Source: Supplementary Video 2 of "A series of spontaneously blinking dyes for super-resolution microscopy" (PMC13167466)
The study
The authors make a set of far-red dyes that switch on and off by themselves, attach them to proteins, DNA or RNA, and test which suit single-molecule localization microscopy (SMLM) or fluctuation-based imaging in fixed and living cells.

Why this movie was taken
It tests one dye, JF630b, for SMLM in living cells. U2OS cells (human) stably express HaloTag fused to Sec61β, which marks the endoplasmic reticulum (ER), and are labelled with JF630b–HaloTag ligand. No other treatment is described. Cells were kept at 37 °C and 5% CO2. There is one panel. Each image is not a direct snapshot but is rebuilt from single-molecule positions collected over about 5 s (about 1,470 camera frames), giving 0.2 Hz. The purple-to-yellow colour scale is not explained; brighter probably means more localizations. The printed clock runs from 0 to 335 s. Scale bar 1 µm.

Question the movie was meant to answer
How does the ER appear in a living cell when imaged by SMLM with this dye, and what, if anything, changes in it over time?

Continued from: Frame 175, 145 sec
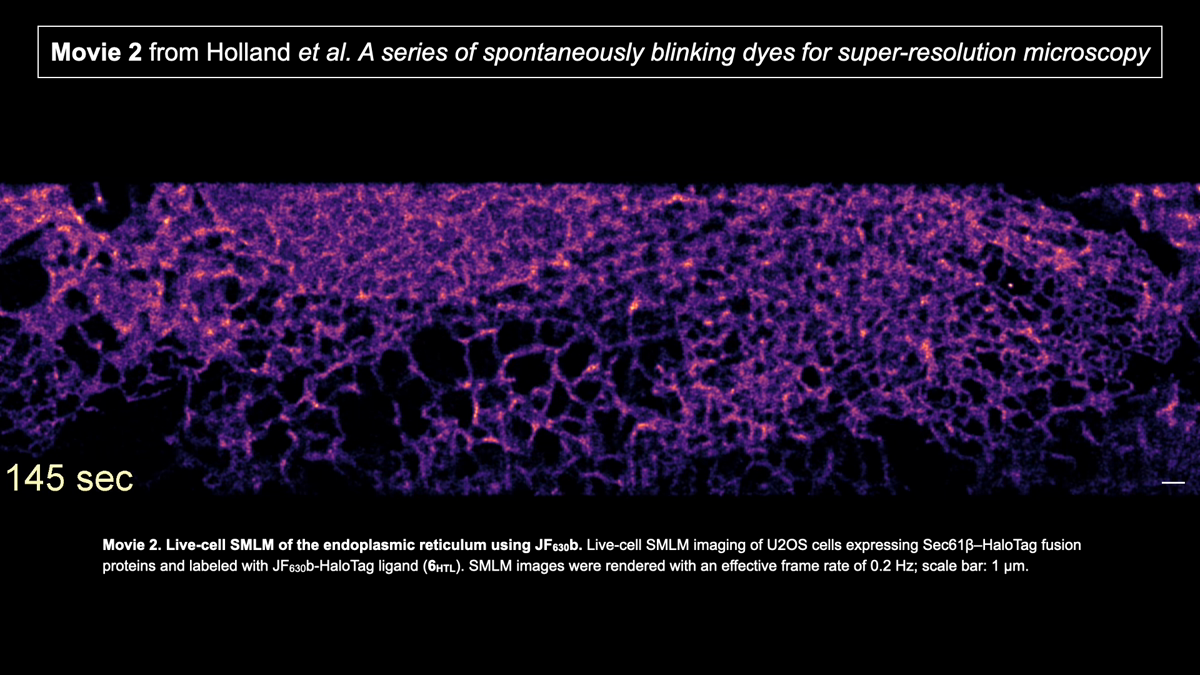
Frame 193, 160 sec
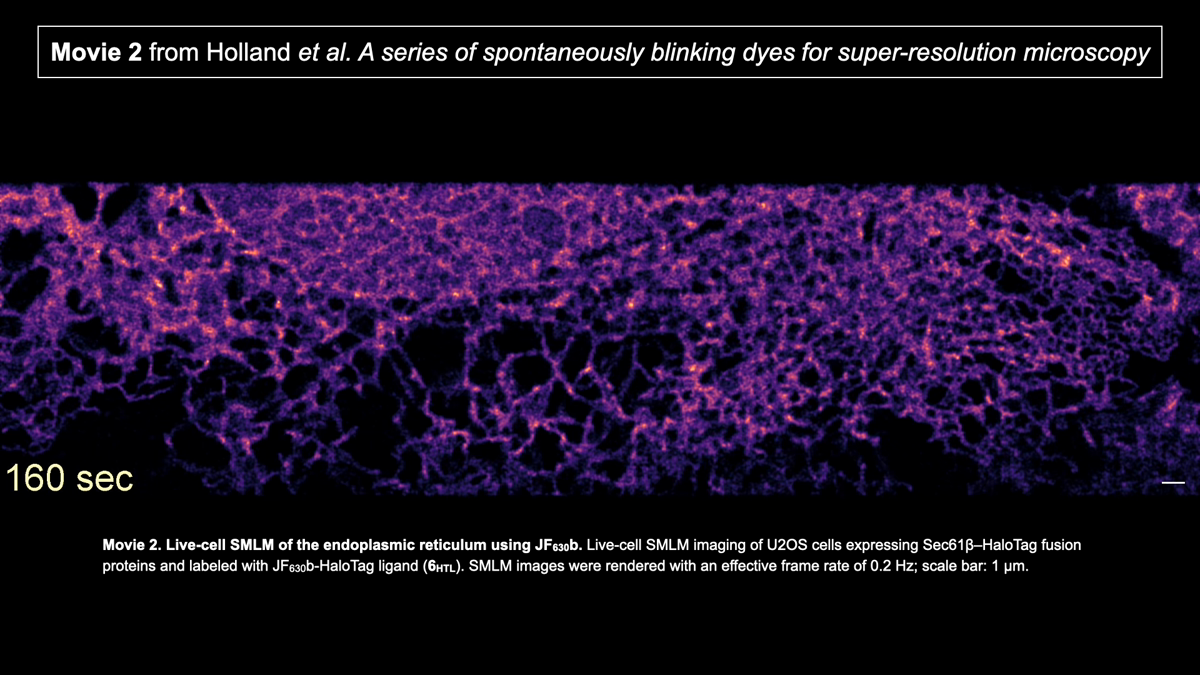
The ER closes one of its openings with a new bridge. In the far-left membrane at the upper edge, a tubule with a free-looking, densely localized tip juts into a broad opening at 145 s; by 155 s membrane spans it, and by 160 s a continuous strand separates two spaces. This is a good candidate for a tubule growing across and fusing, probably through atlastin, though a missed link or a sliding tubule could look similar.

Below, the slit above the persistent oval gap widens from 150 s, and the oval narrows and tilts by 155–160 s, so whatever fills these spaces probably shifts or deforms. The straight strand between the paired openings beneath still stands at 150 s, when a third small opening lies beside them. By 155 s it is faint and displaced and the spaces merge into a wider irregular one, so the earlier membrane ingrowth there was also reversible.

Within the putative nuclear envelope, a rounded, sparsely localized patch about 1.4 µm wide stands out at 160 s. It is fainter but measurable at the same place in the images since the start, so a lasting feature is more likely than a chance pattern. A local fold or indentation of the envelope, or a hole in ER lying over it, could produce it.

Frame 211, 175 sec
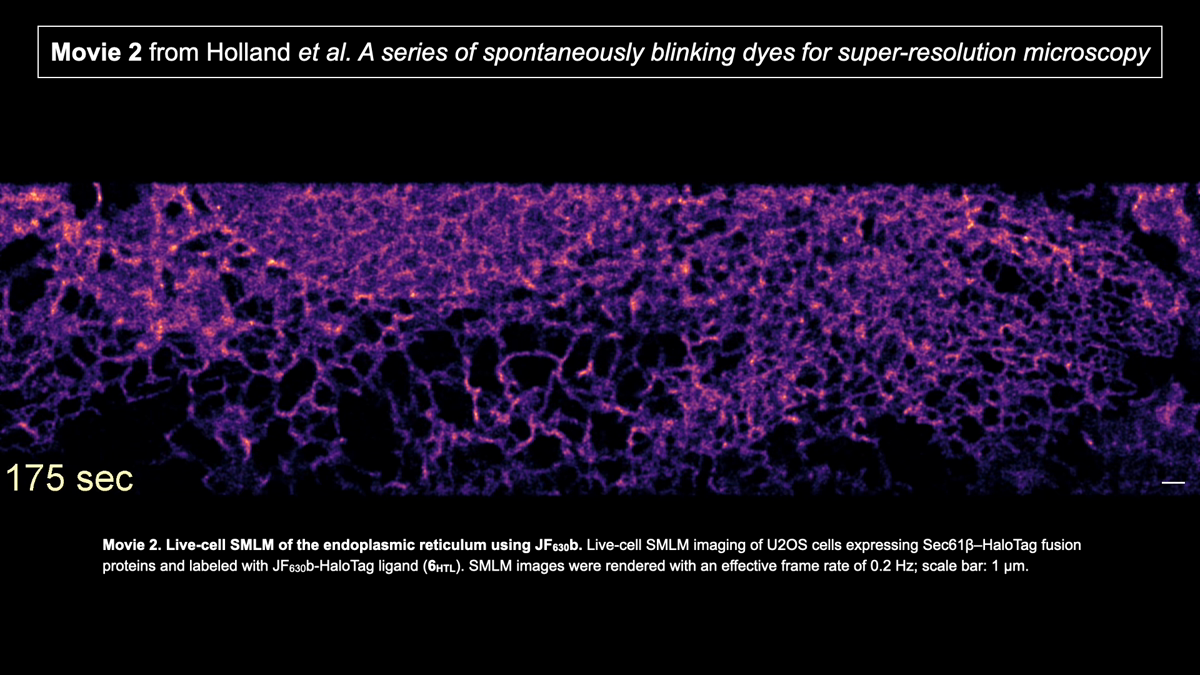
The ER keeps its new bridge at the upper edge of the far-left membrane: the strand shifts and bends but still separates the two openings through 175 s. A chance alignment or poorly sampled link is now less likely, which strengthens the case for a real junction, though fusion itself is not resolved. Below, the ER again subdivides the wide irregular opening. Membrane crosses it by 165 s, leaving an oblique oval and smaller spaces that remain divided to 175 s, probably because a tubule grew in or slid across.

In the central network, an arched tubule continues to frame a rounded opening from 160 to 175 s, flattening slightly as its junctions move. Beside it, a short, densely localized Y-shaped stub recurs from 165 to 175 s with no clear connection at one end. Its recurrence argues against a chance cluster, but it may be a stalled growing tip or the remnant of a detached wall.

The rounded, sparse patch in the putative nuclear envelope is less obvious after 160 s but stays sparser than its surroundings at the same place through 175 s. A lasting fold, indentation or hole in overlying ER therefore remains possible.

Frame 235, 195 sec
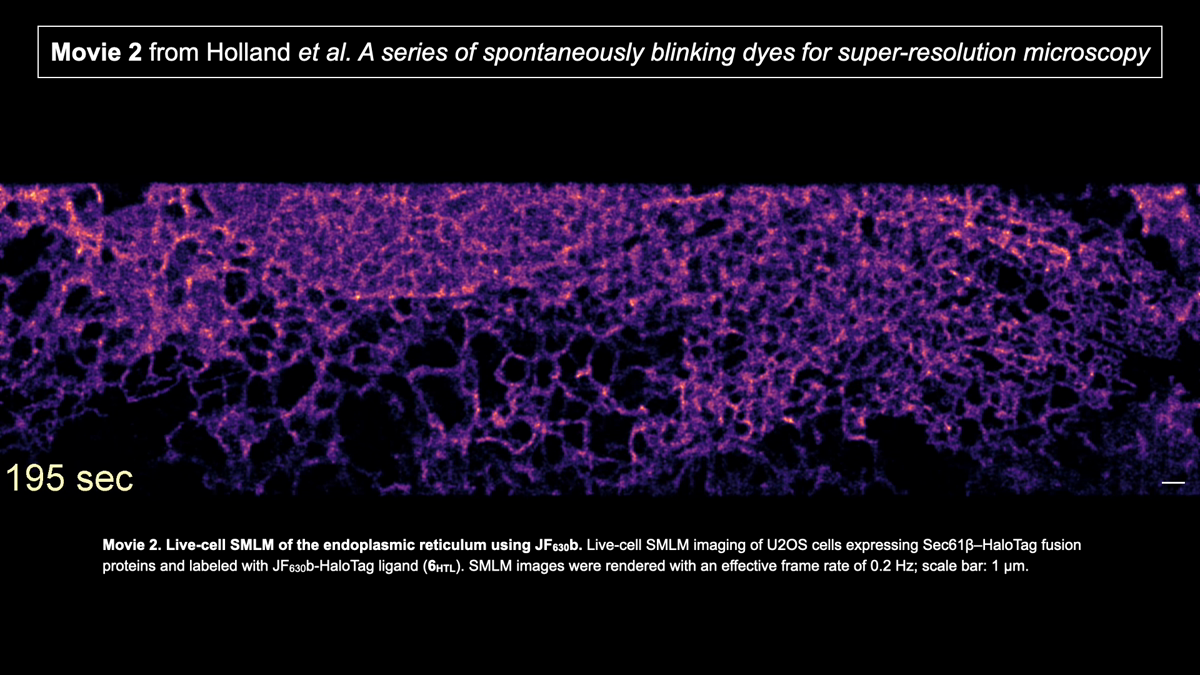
The ER opens some spaces and closes others, while certain junctions barely change. In the far-left membrane, the bridge at the upper edge still stands at 195 s, but the opening on its outer side narrows as dense membrane advances into it. Below, two small openings are clear at 190 s; by 195 s sparse membrane fills one while the other stays open, so they do not merge.

The lower border of the putative nuclear envelope becomes a sharp, densely localized line from 185 to 195 s. A tubule may have settled along it, or the envelope edge may have come into better focus.

In the central network, a thin strand crosses the rounded opening beneath the arched tubule at 180–185 s. It shifts and thickens into a wall, and by 190–195 s the space on one side is a small closed ring. The new ring therefore comes from partitioning a larger polygon, probably by a tubule growing across or sliding in and fusing, rather than from the whole loop shrinking. Beside the large empty area, the hooked tubule and a Y-shaped junction next to it persist throughout, so remodelling is locally uneven.

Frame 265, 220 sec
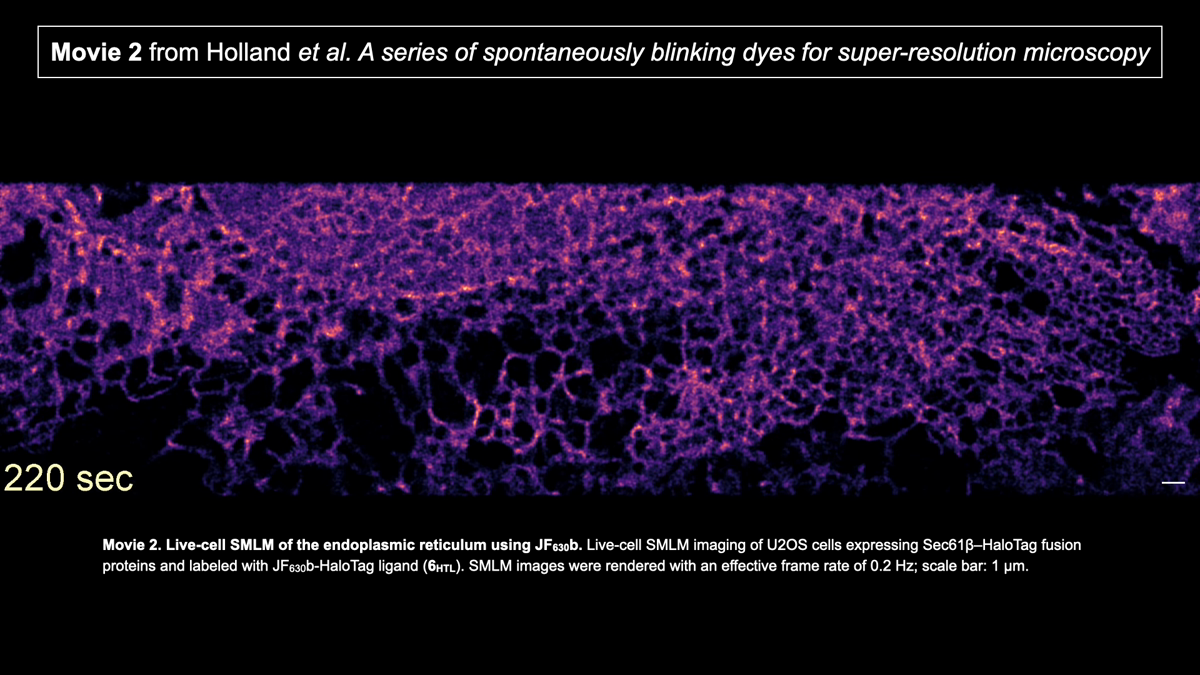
The ER reshapes the dense far-left membrane most. The oblique upper gap becomes a tall, upright opening by 205 s and stays so through 220 s, with only a narrow constriction separating it from the gap below. An unlabelled organelle turning or moving through probably pushes the membrane aside, though an edge retracting would look similar. A smaller gap nearby is clear from 205 to 210 s, then is narrowed and cut by a strand, leaving two slim openings by 220 s. Close by, another opening rounds up from 205 s and is a smooth hole by 220 s, so membrane yields and reoccupies space within seconds.

Deeper in this membrane, an upright, sparsely localized patch flanked by dense strands is clearer by 215–220 s. It may be a sheet thinning or opening into a hole, or a shallow indentation.

In the central network, a nearly upright tubule becomes densely localized from 210 s, suggesting it moves little within each image, while the neighbouring polygons narrow and elongate. The hooked tubule again persists, now spanning the full 220 s of surrounding remodelling.

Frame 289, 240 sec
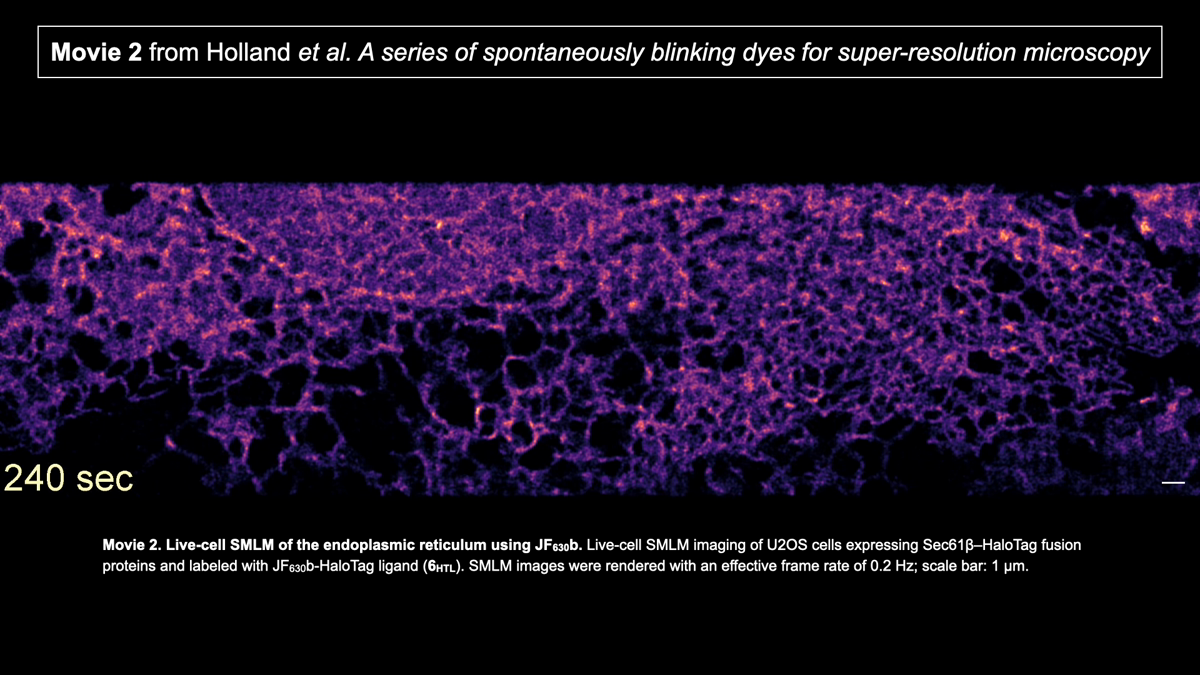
The ER fills some sparse spots in its dense far-left membrane instead of opening them further. The upright, sparsely localized patch there shrinks by 225–230 s and is not distinct by 240 s, so it was not a lasting hole; a shallow indentation or brief thinning fits better. The small rounded gap below it shrinks from about 1.0 to 0.4 µm² but is still open at 240 s, while a neighbouring opening at the membrane's margin widens. A persistent round outline fits an unlabelled organelle better than a chance break in the membrane. The tall opening at the edge keeps only a shorter upward extension as its body rounds up.

The putative nuclear envelope gains a long, dense oblique border from 225–230 s, continuing along the slit. A tubule lying on the envelope, or its edge in better focus, would explain this.

Beside the large empty area, a straight tubule spans an opening by 235–240 s, probably by extending and fusing or sliding across. Centrally, a compact knot of membrane loosens into strands and rings from 225 s. The hooked tubule still persists.

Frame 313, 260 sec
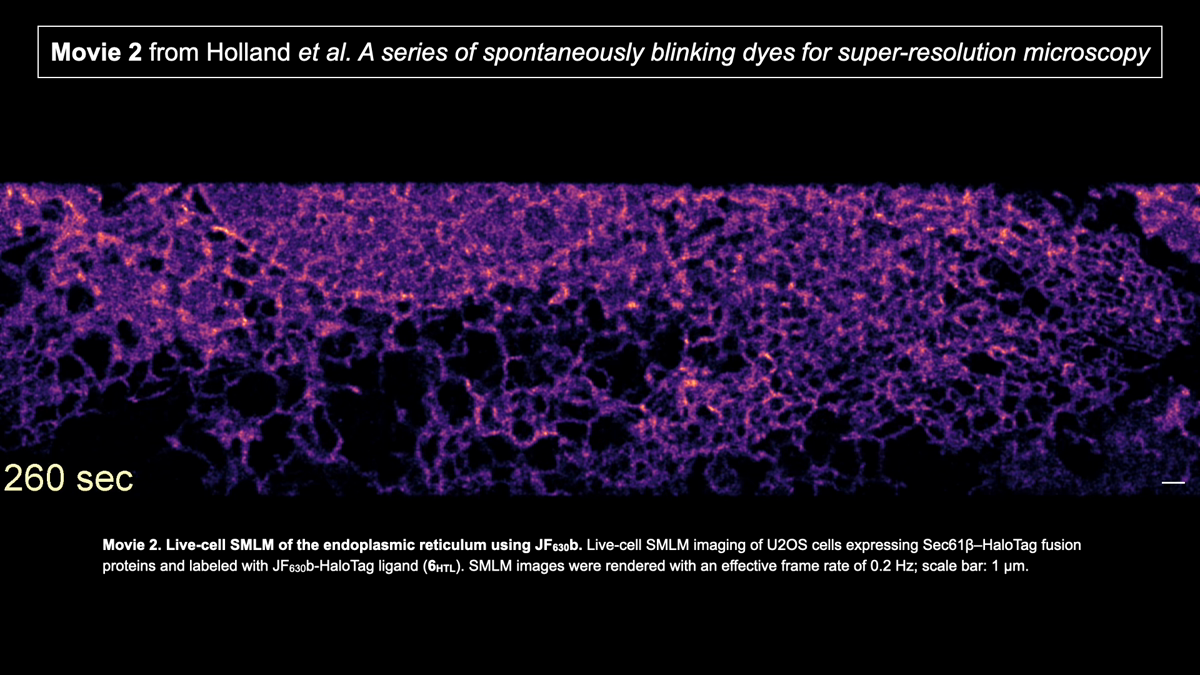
The ER keeps trading walls between openings in its central network. Below the dense layer, an oblique tubule that divides two spaces at 240 s becomes faint at 250 s and is gone by 255 s, leaving one large opening beneath an arched strand. It has probably detached or slid into the neighbouring wall. The polygon beside it shortens and rounds up from 250 to 260 s, while a short upright tubule keeps hanging into the large opening with a free-looking end. Farther along, a straight, densely localized upright tubule linking two horizontal ones stays recognizable from 250 to 260 s, so this junction pair holds while its neighbours change. A small ring beside it also survives, although the dense part of its wall changes.

At far left, membrane encroaches on the rounded edge opening, reducing it from about 3.2 to 1.1 µm² between 255 and 260 s, while a smaller opening below it begins to grow. A large unlabelled body shifting position could do both.

In the putative nuclear envelope, the rounded, sparsely localized patch remains at the same place and is especially clear at 260 s. Its persistence over minutes favours a lasting indentation or envelope fold, or a stable hole in overlying ER.

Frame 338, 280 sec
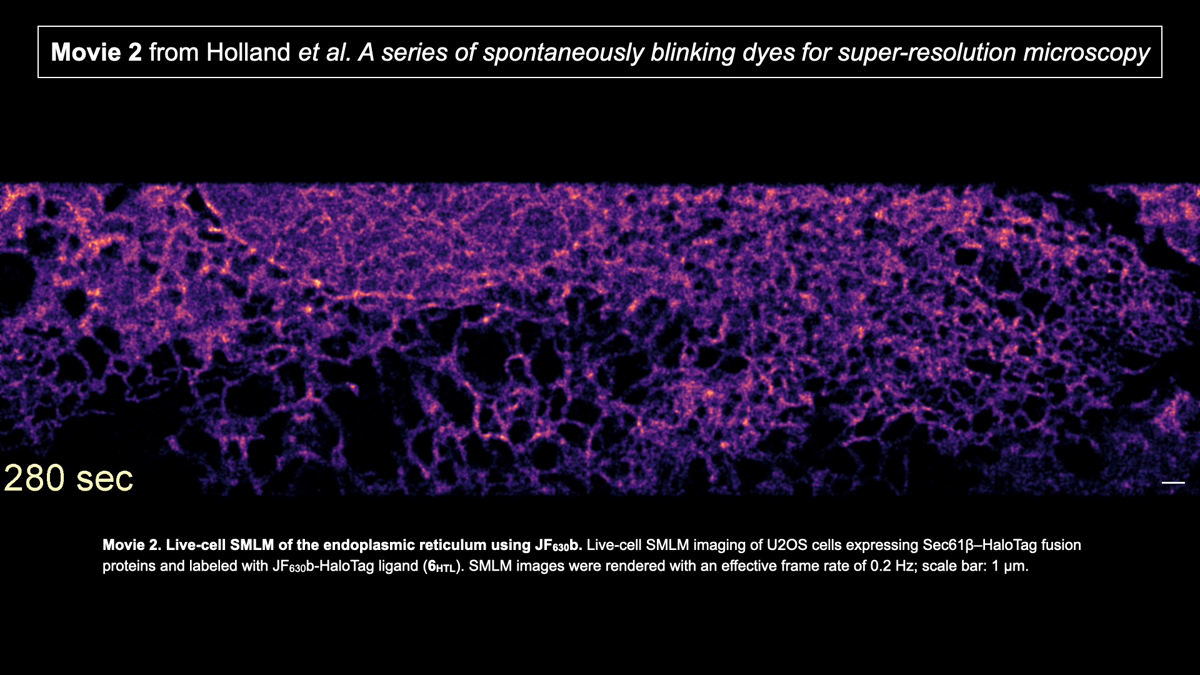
The ER pulls back from the putative nuclear envelope along part of their shared border. A narrow slit there opens into a short row of gaps by 270 s, leaving a triangular space and an oval one at 275–280 s, and its ER-free area roughly doubles from 265 to 280 s. The lower border also sharpens into a long, densely localized line from 265 s. This strengthens the case for a separate envelope, although a tubule lying along it could add to the line. Over the envelope, curved strands are clear again by 270–280 s, and the rounded sparse patch keeps its place among them.

At far left, the edge opening that membrane had encroached on does not recover by 280 s. Instead, its smaller neighbour below expands from about 1.3 to 3.3 µm² by 275 s and becomes round. An unlabelled organelle moving from one place to the other would explain the exchange and the smooth outline. The hooked tubule beside the large empty area persists.

Centrally, an arched tubule juts into a large opening by 280 s, perhaps growing or left by a detached wall. On the far side, the polygons in the fine network and the ER-free cleft beside it show no clear change in this interval.

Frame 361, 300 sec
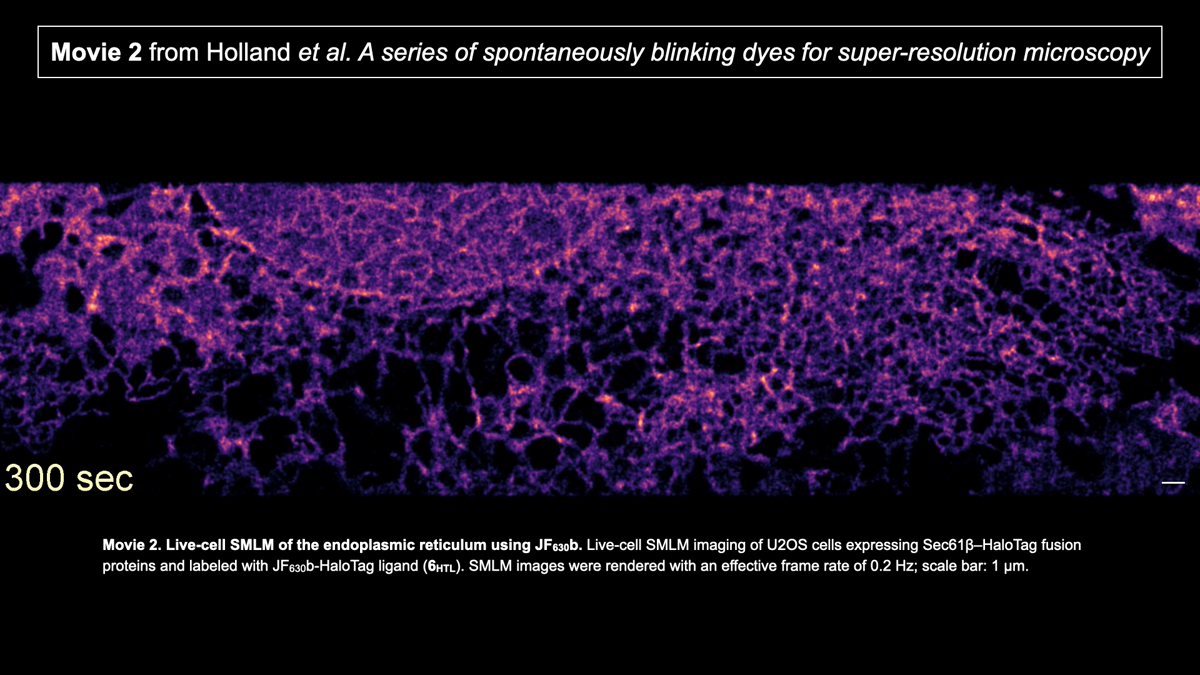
The ER turns what looked like a loose arch into a closed ring and partitions the large opening beside it. The arched tubule in the central network keeps its shape through 285 s, has a clear lower wall by 290 s, and forms a rounder ring at 300 s. I had suggested a growing tip or the remnant of a detached wall; a loop anchored at both ends now fits better, its base either closed by fusion or poorly sampled earlier.

Beside it, the broad opening narrows by 290 s, and a long upright tubule crosses it by 295 s, bending but still present at 300 s. It may have grown across and fused, or peeled away from a neighbouring wall. Nearby, parallel upright strands at 290 s may be several tubules, or one caught in successive positions within a 5 s image.

The putative nuclear envelope keeps its curved border throughout. The rounded sparse patch there recurs through this interval, modestly favouring a lasting indentation or fold over chance loops.

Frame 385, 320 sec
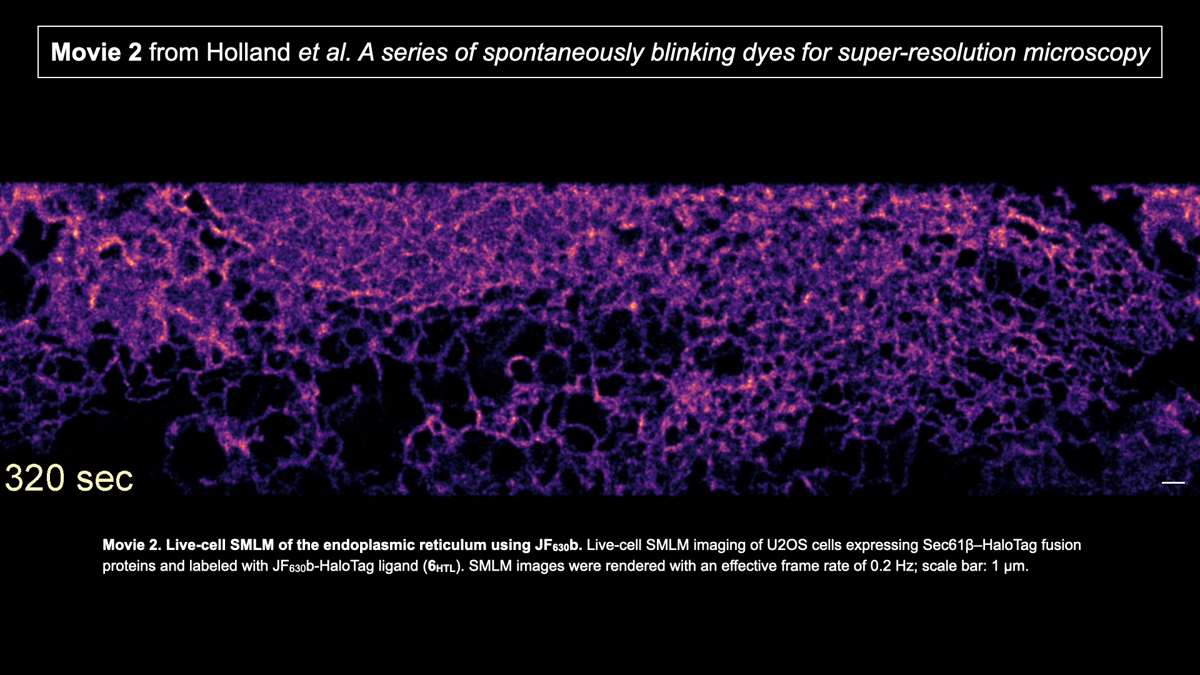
The ER encloses a space at the edge of the large empty area. A small patch of membrane that looks isolated at 300 s becomes an upright strand by 305 s and a curved wall by 310 s, and by 315–320 s it forms most of a rounded loop joined to the dense junction beside it. A tubule has probably extended around the space and fused, perhaps guided by an unlabelled organelle, although faint parts of the wall may have existed earlier and been missed. The hooked tubule nearby still persists.

At far left, the two edge openings run together at 300 s and are separated again by a thin wall by 310 s, while a tubule with a free-looking tip projects into the upper one from 300 to 320 s without crossing it. A tip that stays free this long shows that contact and fusion need not follow extension. Small gaps near the putative nuclear envelope enlarge into two neighbouring rounded openings by 310 s; by 320 s membrane has begun to fill one.

Part of the envelope's lower border is weaker from 305 to 320 s, perhaps because an overlying tubule moved or focus shifted. The rounded sparse patch is faint to the eye but still sparser than its surroundings. The central ring remains recognizable, but its lower wall is less clear.

